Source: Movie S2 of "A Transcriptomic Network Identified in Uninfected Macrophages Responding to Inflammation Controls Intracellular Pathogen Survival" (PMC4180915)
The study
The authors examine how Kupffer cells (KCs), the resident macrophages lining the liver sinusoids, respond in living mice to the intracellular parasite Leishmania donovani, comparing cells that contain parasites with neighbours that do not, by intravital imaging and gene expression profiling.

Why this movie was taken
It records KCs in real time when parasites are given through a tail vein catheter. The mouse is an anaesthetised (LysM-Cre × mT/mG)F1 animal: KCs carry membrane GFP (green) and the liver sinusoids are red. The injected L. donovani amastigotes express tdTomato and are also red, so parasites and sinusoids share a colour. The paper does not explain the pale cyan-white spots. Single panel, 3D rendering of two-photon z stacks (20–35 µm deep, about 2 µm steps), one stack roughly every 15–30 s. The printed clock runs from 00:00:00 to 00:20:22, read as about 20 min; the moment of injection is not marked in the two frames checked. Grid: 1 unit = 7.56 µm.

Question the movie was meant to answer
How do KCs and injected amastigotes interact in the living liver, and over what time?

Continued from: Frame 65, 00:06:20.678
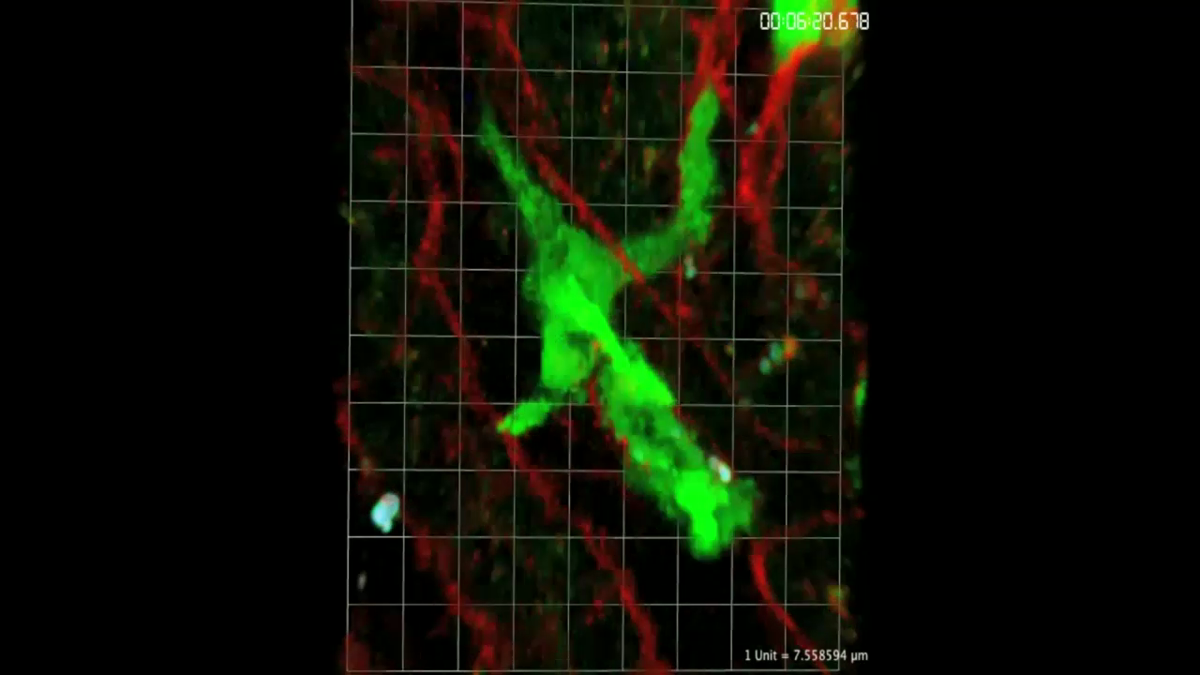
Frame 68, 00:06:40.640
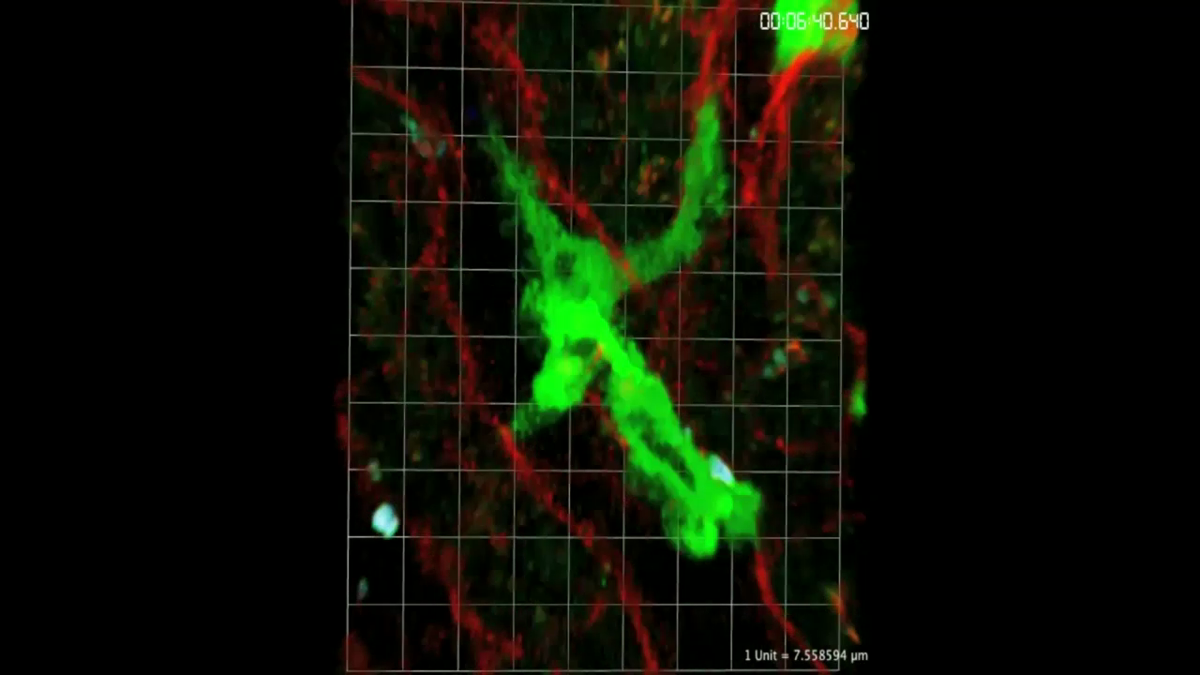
The Kupffer cell rearranges its membrane sharply within one 20 s step while holding the same sinusoid branches. Its lower sheet gathers into two GFP-dense strands along the channel's sides, which leave a dark slit about 7–8 µm long and meet again at the far end. The far-end knob becomes a hollow lobe beside a squared flap. The short side arm dims and thins at its tip as its base swells into a dense lobe, which fits membrane and cortex drawn back toward the body. Actin-driven folding could work this fast, but the neighbouring vessel walls also blur or fade and several pale bodies appear or vanish together, so a depth shift probably exaggerates the change.

The marginal pale body looks larger but stays against the cell. A smaller pale spot now lies at the sheet's edge. It is about 1.5 µm from where the inner body has been, so it is probably a separate deposit rather than that body brought to the surface. The hollow lobe resembles a phagocytic cup but holds no identifiable parasite.

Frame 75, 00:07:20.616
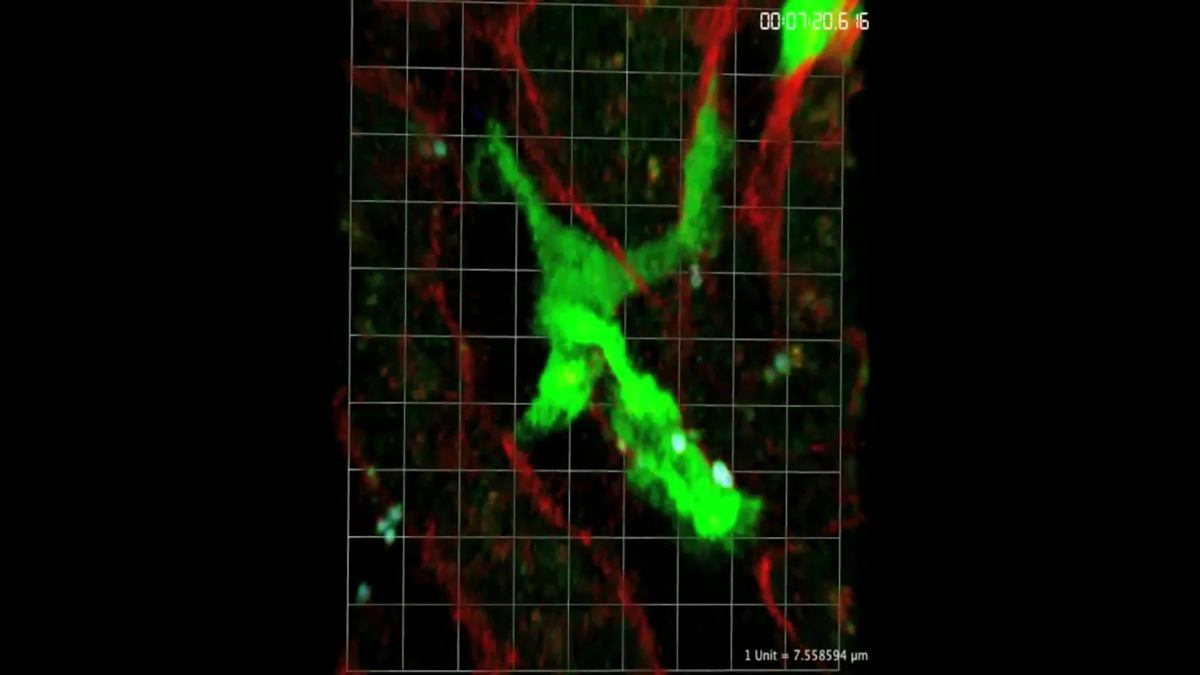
The anchored Kupffer cell is pulling its far end into a compact mass. The hollow lobe there collapses into a ragged point by 7:00, then a dense, rounded end by 7:20, as the neighbouring flap shrinks. No cargo is seen entering, so the lobe was more likely a ruffle than a phagocytic cup. The slit in the sheet lengthens, then partly fills as the membrane GFP folds back over it, while the side arm broadens with a frayed edge. Actin-driven ruffling fits, though sharper vessel walls near the upper arms suggest some depth change.

By 7:20 the inner pale body, about 2 µm across, is back within the sheet's outline, some 7 µm from the marginal one and exactly where it stood at 5:40. Brighter but unmoved after more than a minute out of view, it behaves as a fixed deposit. Away from the cell, one large pale body becomes a cluster of smaller ones, which could be the same deposit seen at another depth. Neither change identifies a parasite or shows uptake.

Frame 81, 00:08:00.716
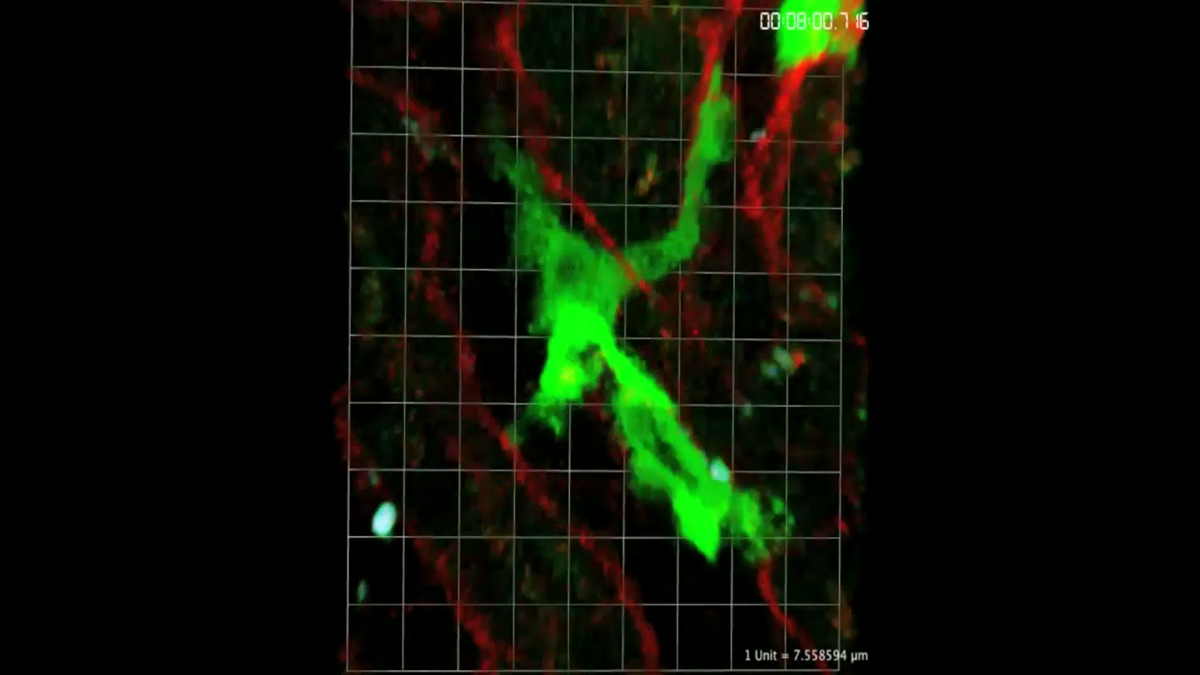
The Kupffer cell is spreading membrane again at the far end it had just compacted. The rounded end draws into a point by 7:40, and by 8:00 a lacy GFP-positive patch, about 8 µm across, lies beside it where there was only a short, faint flap. Rapid actin-driven ruffling could build such a fringe, but its dark holes also resemble the leukocyte seen near here at 2:20. Elsewhere the slit in the sheet reopens, while the side arm shrinks to a ragged lobe with a thin thread toward the opposite wall.

A small spot of overlapping GFP and tdTomato-like signal, about 1.5 µm across, stays in that lobe throughout. A similar faint spot was already near the same place in many stacks over the previous five minutes, so it is not a new arrival; autofluorescent lysosomes or underlying vessel wall are likelier than a freshly caught parasite.

The inner pale body disappears after 7:40; the marginal one briefly looks double, then single. The distant cluster is one bright body again by 7:40, so it had only changed focus, not separated. Uptake remains unproven.

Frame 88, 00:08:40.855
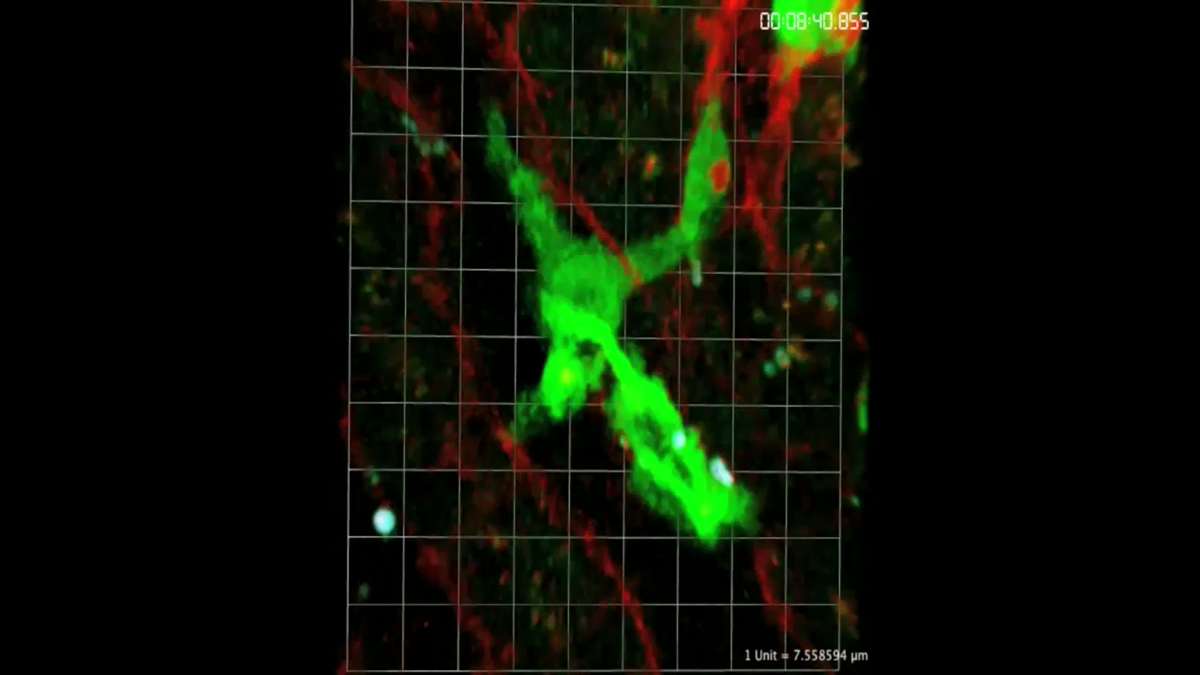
The Kupffer cell material has now met its first convincing candidate amastigotes. By 8:20 two discrete tdTomato-positive bodies, absent at 8:00, touch it about 27 µm apart: a bright oval, about 3.5 µm across, at the flank where the fainter upper sheet meets the dense body, and a dimmer one, about 2.5 by 3.5 µm, beside the upper arm, just below a GFP-positive loop with a dark centre. By 8:40 the arm has broadened and its membrane GFP surrounds the dimmer body, which has barely moved. This fits a phagocytic cup closing around a particle held in place, though the projection could also show one lying above or below the arm. Their size and sudden arrival suit parasites carried in blood, and the uninfected movie has no such bright, compact bodies. Platelet clumps or fragments of host cells could still carry tdTomato.

The bright oval is gone by 8:40, too soon for digestion, so it probably detached or moved out of depth.

At the far end, the lacy patch shrinks to a short lobe. The inner pale body is back by 8:20, as a fixed deposit would be.

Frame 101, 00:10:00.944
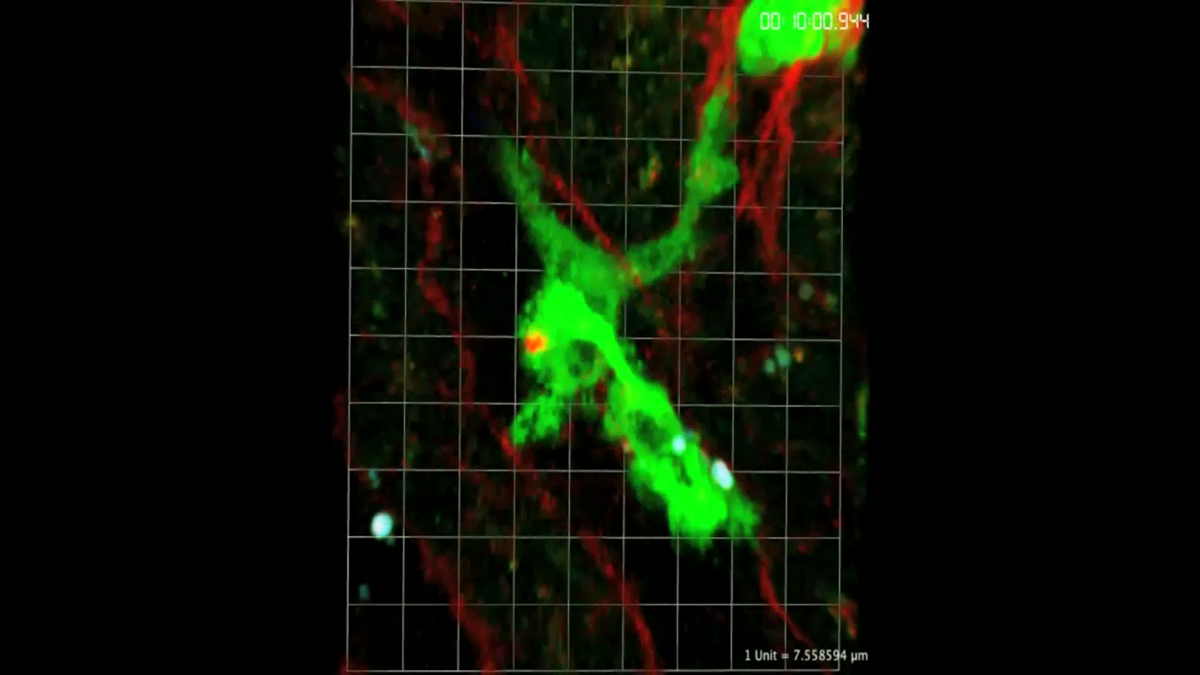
The Kupffer cell now gives the clearest sign of capturing a candidate amastigote. At 9:40 a bright tdTomato-positive body, about 3.5–4 µm across, lies against the cell body's outer flank, about 4.5 µm from where the earlier oval touched; it could be that particle back in view or another. By 10:00 it has shifted only about 0.5 µm, but membrane GFP overlaps its inner half and reaches 1.5–2.5 µm outward along both sides, while its outermost face is still nearly bare. The membrane therefore came to the particle, as the rim of an open, actin-driven phagocytic cup would, within 20 s. This flank had also bulged at 9:20 before the body appeared, so chance ruffling over it remains possible.

The dimmer body in the upper arm becomes mottled by 9:00 and indistinct by 9:20. Deeper uptake, release or a depth change could explain this; it is too early for digestion, so my proposed cup there remains unconfirmed.

Beyond the far end, a round leukocyte about 8–9 µm across enters by 9:00, shows dark patches at 9:20 and is gone by 9:40. The marginal and inner pale bodies persist through these encounters, consistent with a separate origin.

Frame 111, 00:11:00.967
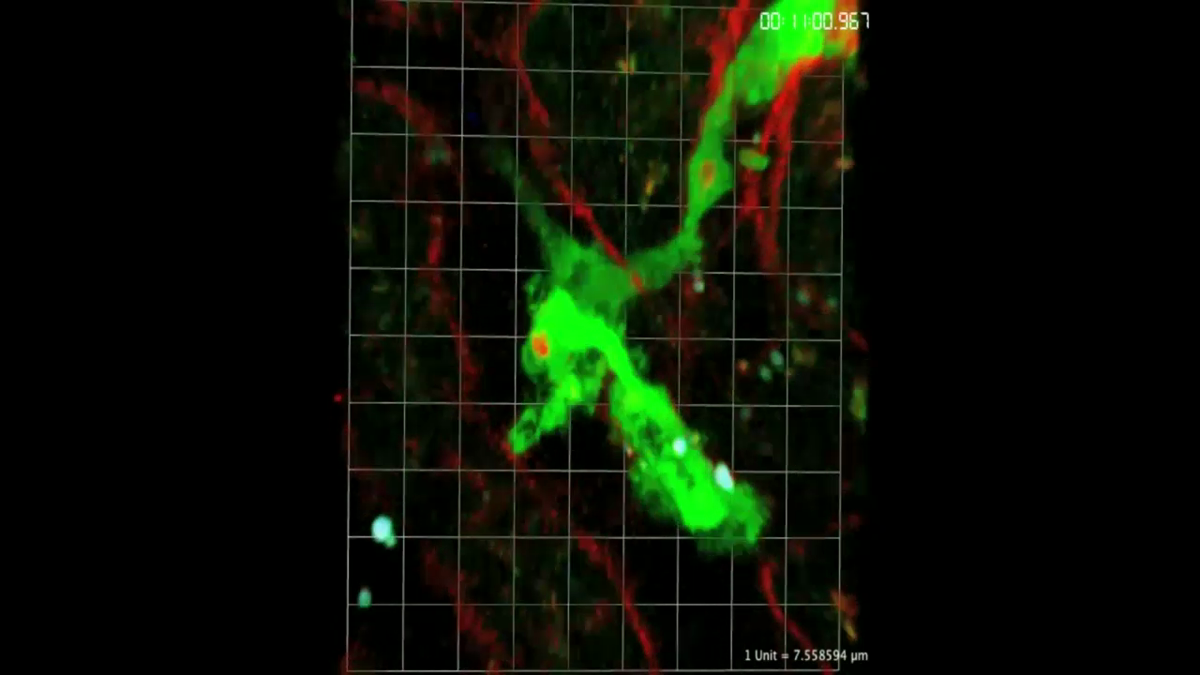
The Kupffer cell holds its captured candidate amastigote, and uptake now looks much more likely. By 10:20, 40 s after the body appeared, the open cup has become a dense, rounded mass with membrane GFP on every side of the tdTomato-positive body and about 2 µm thick beyond its outer face; a rim of about 1 µm remains at 11:00. A ruffle passing over it by chance would probably have exposed it again within that time. Engulfment fits best, with the body perhaps in a phagosome near the cell surface, though closure and parasite identity are not shown. Its slight dimming at 11:00 says nothing about killing.

From 10:20 a thin tdTomato crescent, 2–3 µm long, lies on the mass's upper edge, within about 1.5 µm of where the first oval touched at 8:20. It could be that particle partly hidden, or a strip of vessel wall.

The side arm, faint at 10:20–10:40, returns with a hollow tip, probably through folding and depth change together.

In the upper arm, a tdTomato-positive body reappears where the dimmer one was lost, sharpest at 10:40 and ringed by membrane GFP. If it is the same body, it was retained, so release is less likely. The arm now thins below it and meets the neighbouring GFP-positive cell, which might be the true captor.

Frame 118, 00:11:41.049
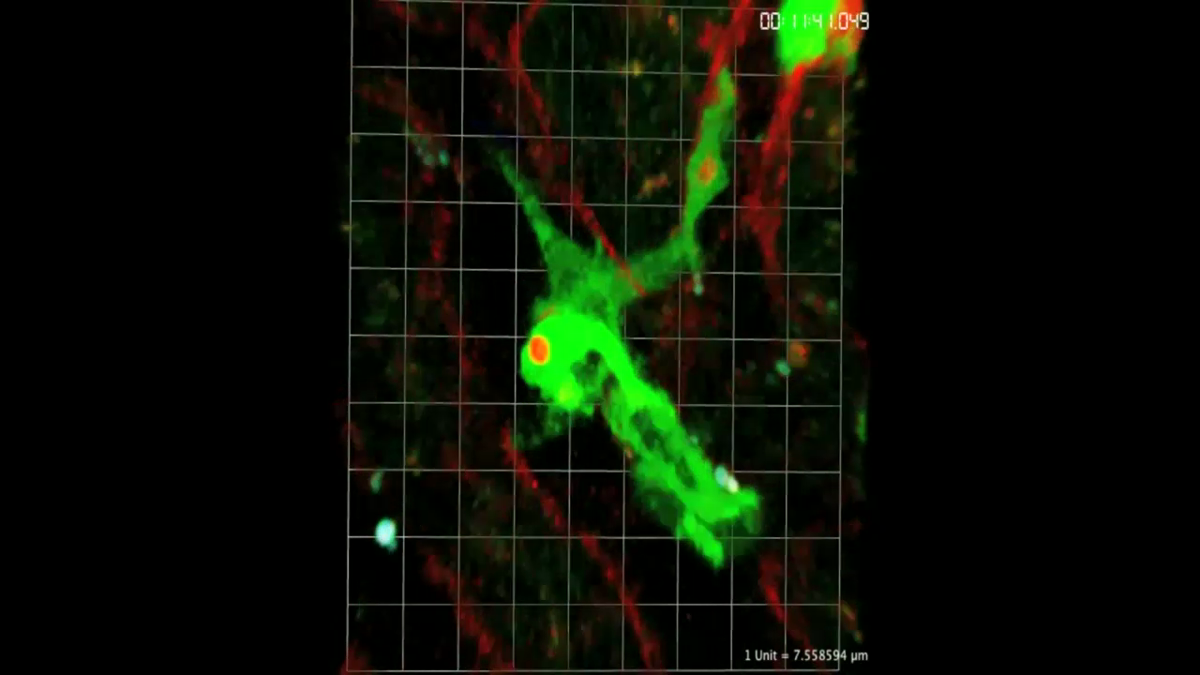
The Kupffer cell gathers its body around the candidate amastigote and holds it, strengthening the case for engulfment. By 11:20 the loose flank is a dense, rounded lobe again with membrane GFP on every visible side of the tdTomato-positive body, about 3 by 3.5 µm, though only about 1 µm thick on its outer face; the body stays almost in place through 11:41. An intact particle in a phagosome beneath the surface fits best, though a closed phagosome is not resolved. The body is brighter again, so its dimming at 11:00 was not progressive loss. The thin tdTomato crescent persists on the lobe's upper edge.

As the body rounds up, the side arm shrinks to a thin remnant by 11:20 and is barely visible by 11:41, suggesting membrane and cortex drawn inward or a change in depth. The far sheet then opens gaps and forks, so remodelling continues away from the particle.

In the upper arm, the second tdTomato-positive body remains ringed by membrane GFP. That arm tapers short of the neighbouring GFP-positive cell, which weakens my suggestion that the neighbour was the captor. It joins the fainter upper sheet, which meets the dense lower body at a sharp border, so the two particles may lie in two overlapping Kupffer cells.

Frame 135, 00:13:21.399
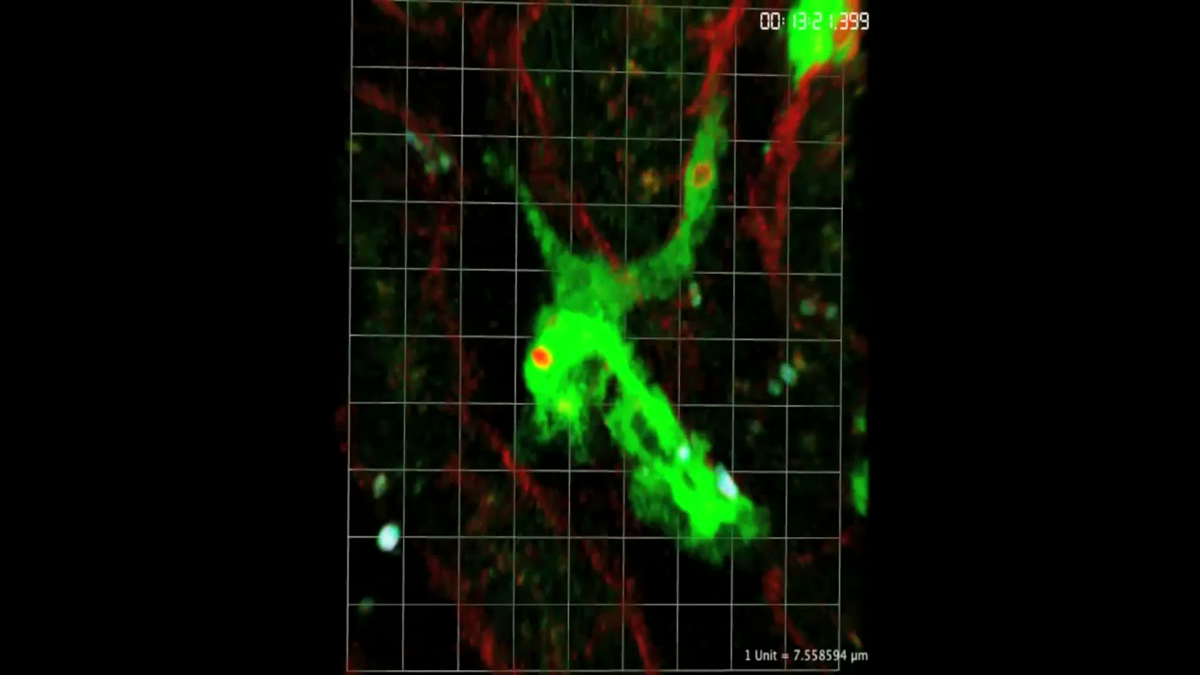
The Kupffer cell keeps its candidate amastigote where it was captured, now more than three and a half minutes after first contact. The tdTomato-positive body stays within the same lobe, rimmed by membrane GFP, while membrane around it is reshaped, as expected of an internalized particle rather than one loosely stuck outside. It looks smaller only at 13:21, so depth or orientation could explain that. L. donovani amastigotes are known to survive in phagolysosomes, but this movie does not report killing or survival.

The thin tdTomato crescent stays on the lobe's upper edge, dimming but shifting inward with it by about 2 µm since 10:20. It travels with the cell, so cargo is somewhat likelier than vessel wall, but this is a guess.

The second body also remains enclosed in the upper arm, more ring-like by 13:21. A vacuole with a labelled margin is possible, but so is overlying GFP masking its centre.

Holding cargo does not stop surface activity. The forked far end fuses into a blunt, fringed mass by 12:01, points at 12:41, then becomes blunt again, while the body's lower edge frays at 13:21, probably by actin-driven ruffling. A small GFP-positive object near the distant sinusoid appears only at 12:01, perhaps part of a passing leukocyte.

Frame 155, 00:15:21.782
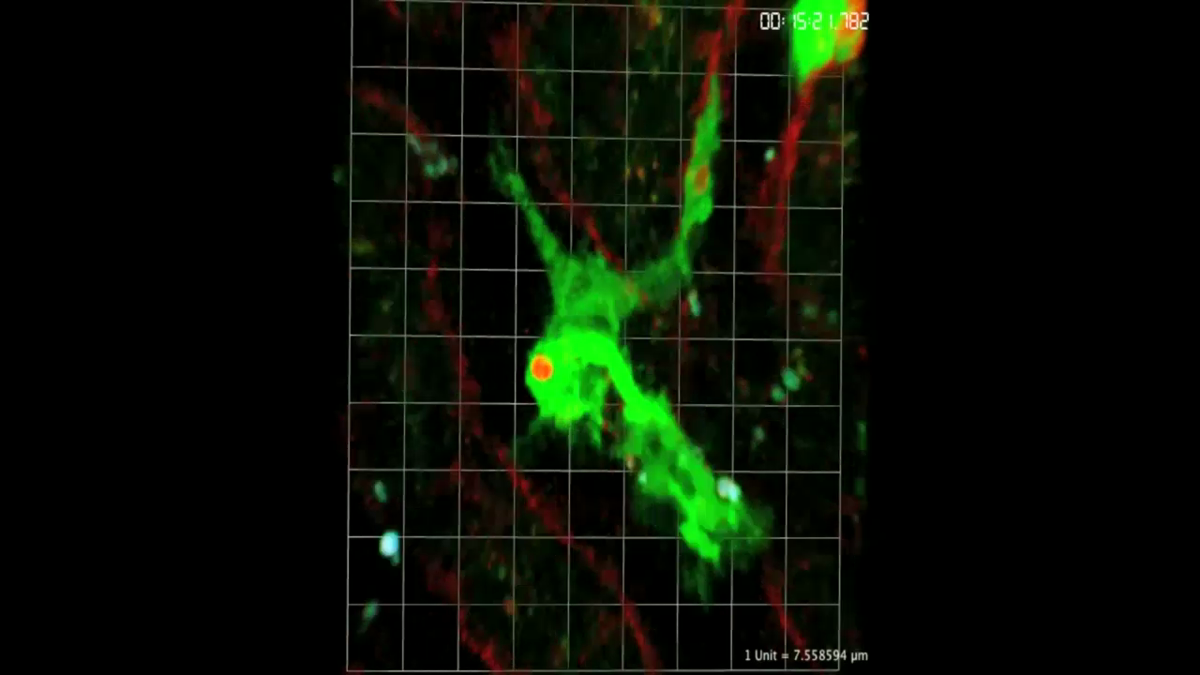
The Kupffer cell still holds its candidate amastigote more than five and a half minutes after contact, which makes stable internalization the best reading. The tdTomato-positive body keeps its place in the lobe with membrane GFP around it; it drifts about 1 µm, of which the surrounding tissue shares about half, so I see no clear transport inward. It is back to about 3 by 3.5 µm by 13:41 and rounder by 14:41, confirming that its small size at 13:21 was not shrinkage. Nothing here reports phagosome maturation or parasite killing.

The tdTomato crescent on the lobe's upper edge fades after 14:01. At 14:41 a dim tdTomato-like spot, about 1.5 µm across, lies deeper in the lobe, about 3.5 µm from the captured body. It could be the same material carried inward or a separate spot, because the step between them was not followed clearly.

The second body loses its clear ring and by 15:21 is a dim patch in a narrower arm. Depth change or masking by GFP could explain this, so its fate is open.

Elsewhere the membrane keeps cycling: the body's lower edge smooths by 13:41 and frays again by 14:41, while the far end alternates between pointed and blunt. By 15:21 the far sheet has thinned and the inner pale body has faded from view, so depth probably contributes.

